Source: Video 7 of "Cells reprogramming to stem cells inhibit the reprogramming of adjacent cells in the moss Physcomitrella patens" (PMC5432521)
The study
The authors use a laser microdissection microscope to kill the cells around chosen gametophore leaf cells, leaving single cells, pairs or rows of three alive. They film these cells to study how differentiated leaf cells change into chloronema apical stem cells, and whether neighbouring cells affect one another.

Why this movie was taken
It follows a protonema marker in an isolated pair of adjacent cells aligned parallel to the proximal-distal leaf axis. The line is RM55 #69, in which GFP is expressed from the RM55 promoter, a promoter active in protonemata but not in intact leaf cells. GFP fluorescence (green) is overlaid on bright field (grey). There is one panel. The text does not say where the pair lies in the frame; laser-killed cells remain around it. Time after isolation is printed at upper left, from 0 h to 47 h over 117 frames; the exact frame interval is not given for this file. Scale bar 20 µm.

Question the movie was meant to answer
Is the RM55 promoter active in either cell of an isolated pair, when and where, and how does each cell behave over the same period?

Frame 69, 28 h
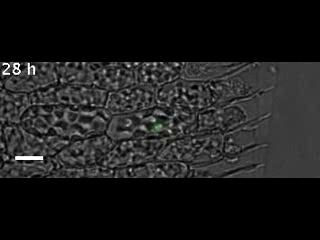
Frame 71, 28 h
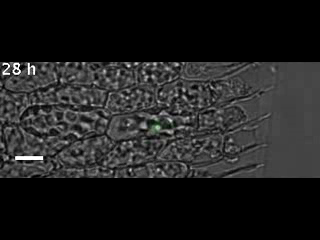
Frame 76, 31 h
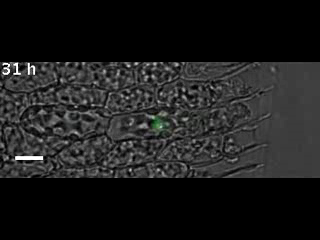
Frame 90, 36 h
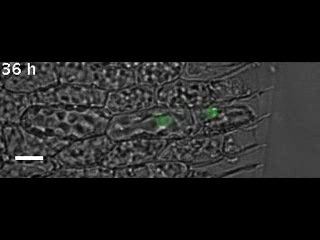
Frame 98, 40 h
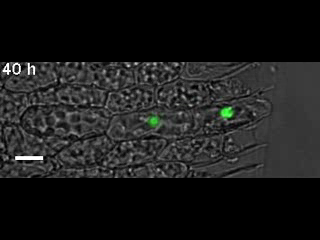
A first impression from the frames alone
The non-responding partner may switch the protonema promoter on briefly and then lose it. Frames: a faint GFP trace lies over the partner's round, pale-rimmed mid-cell body at 27 h. It recurs in several images from about 29 to 34 h, then only occasionally, and never over dead cells. It appears while the neighbour's GFP is rising steeply and fades around the time the neighbour divides. Established: leaf cells are normally joined by plasmodesmata, and cut-edge leaf cells that do not protrude can raise and then lose a reprogramming reporter. Inference: the partner may have entered the same programme and been held back by its faster neighbour. Alternatively, a little reporter may have crossed the shared wall into the partner's nucleus, or noise may have accumulated. The signal is near the detection limit.

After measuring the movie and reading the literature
Faint marker in the held-back cell, already reported
In one moss cell pair, the cell that failed to become a stem cell carries a barely visible trace of the marker, but its apparent loss is not shown, and the paper already reports from other pairs that held-back neighbours can turn this marker on and then lose it.

When two neighbouring moss leaf cells are isolated together, often only one becomes a stem cell. The first reader saw a faint trace of the protonema marker in the cell that did not respond, and suggested that it switched the promoter on briefly and then lost it. This is one cell in one movie, and the raw fluorescence needed to test either the identity or the loss of the signal is not available.

A trace is there. Of 56 compression blocks covering the partner and dead cells beside it, one is ever properly coloured, and it holds the pale-rimmed mid-cell body. It is coloured in 0 of frames 1-66 and in 16 of the 51 after, chiefly 10 of 12 in frames 73-84. The same measurement finds the responder's onset at frames 46-52, so it can detect a weak true signal.

Much speaks for caution. Each coloured frame differs from grey by one step, and 14 of 16 lack the green signature of the responder's clear first signal. Single-cell movies show comparable one-step colour before promoter activity, even outside the isolated cell. The partner in the RM09 pair movie is blank.

The fade is not established. The block drops out while the neighbour divides but returns at frames 94-96, 101 and 110, and such a signal goes on or off by rounding. The paper's own stills of this pair show, by eye, faint green in the partner at 24, 36 and 48 h: earlier and later than the movie suggests. At 36 h the tint lies beside the rimmed body, so its nuclear position is approximate.

The likeliest meaning, at about 0.6, is weak RM55 promoter activity in a partner that started reprogramming and stalled. Background light or transferred GFP are not excluded, and that the neighbour caused the stall is untested here; in RM55 pairs the paper itself found no departure from independent fates.

As biology this is already printed. The source paper says that some pairs gain GFP in both cells, that it diminishes in the cell that does not grow, and that inhibition therefore acts even after marker expression. It plots RM55 pairs, almost all of whose non-growing cells rise and some of which decline, with peaks at about 40-60 h, and triplets. It also reports that 8 of 9 partners protrude once the stem cell is killed. What remains is small: the pair chosen to illustrate responder-only expression carries a faint trace in its partner. Raw images of this pair would settle whether that is GFP.

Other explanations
1. Autofluorescence, bleed-through or background (about 0.25). For: Videos 2 and 3 have one-step colour near frames 8-12, before promoter activity, and Video 2 has it at the left edge outside the isolated cell in up to 42 frames; blue-grey cast in 14 of 16 frames. Against: in this movie no colour precedes frame 46, and the other partner blocks, also full of chloroplasts, never colour.
2. GFP or its RNA crossing from the responder (about 0.1). For: onset in the movie follows the responder's by about 20 frames; the paper cites anisotropic Dendra2 transport in moss leaves. Against: the 24 h still already shows the tint when the responder is very faint; no gradient from the shared wall. Needs a non-mobile or photoconverted reporter; not testable here.
3. Pure codec noise (about 0.05). Against: one fixed block, and tint in separately saved stills. The on/off timing, however, is probably rounding by the codec (about 0.8).
4. Focus or nuclear movement: could modulate a signal of any of these kinds. Authors chose a focal plane from one or five z-planes; the body stays in the block in the frames viewed from 67 to 112. Not excluded.

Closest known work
PMC5432521 (source, opened): same line, same pair, same phenomenon plotted in other pairs and triplets. What is left: only that this particular pair, given as responder-only, has a faint tint in its partner. PMC5290140 (opened at selected passages): PpCSP1-Citrine accumulates mainly in leaf cells at the cut and gradually decreases after reprogramming; whole leaves, another reporter. PMC6511839, PMC3344888, PMC12316476 (abstracts only, not opened): reprogramming transcriptomes and chromatin. PMC12057679 (abstract only, not opened): abscisic acid lowers plasmodesma density in this moss; bears on the transfer rival only.

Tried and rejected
A smooth intensity trace of the partner: impossible, since colour is a single quantised step. The decline tested with Fisher gave a low p but was set aside: frames are not independent and the 48 h still keeps the tint. Partner signal in Video 6: none, none evident in Fig. 5a. Duplicate frames: none. Pixel measurement of Fig. 5b: file not in the sandbox, so stills were judged by eye. First script failed on an import, and one gave no output; both were redone. Labels printed for two folders in a check are shifted: other2 is Video 2, other3 is Video 3.

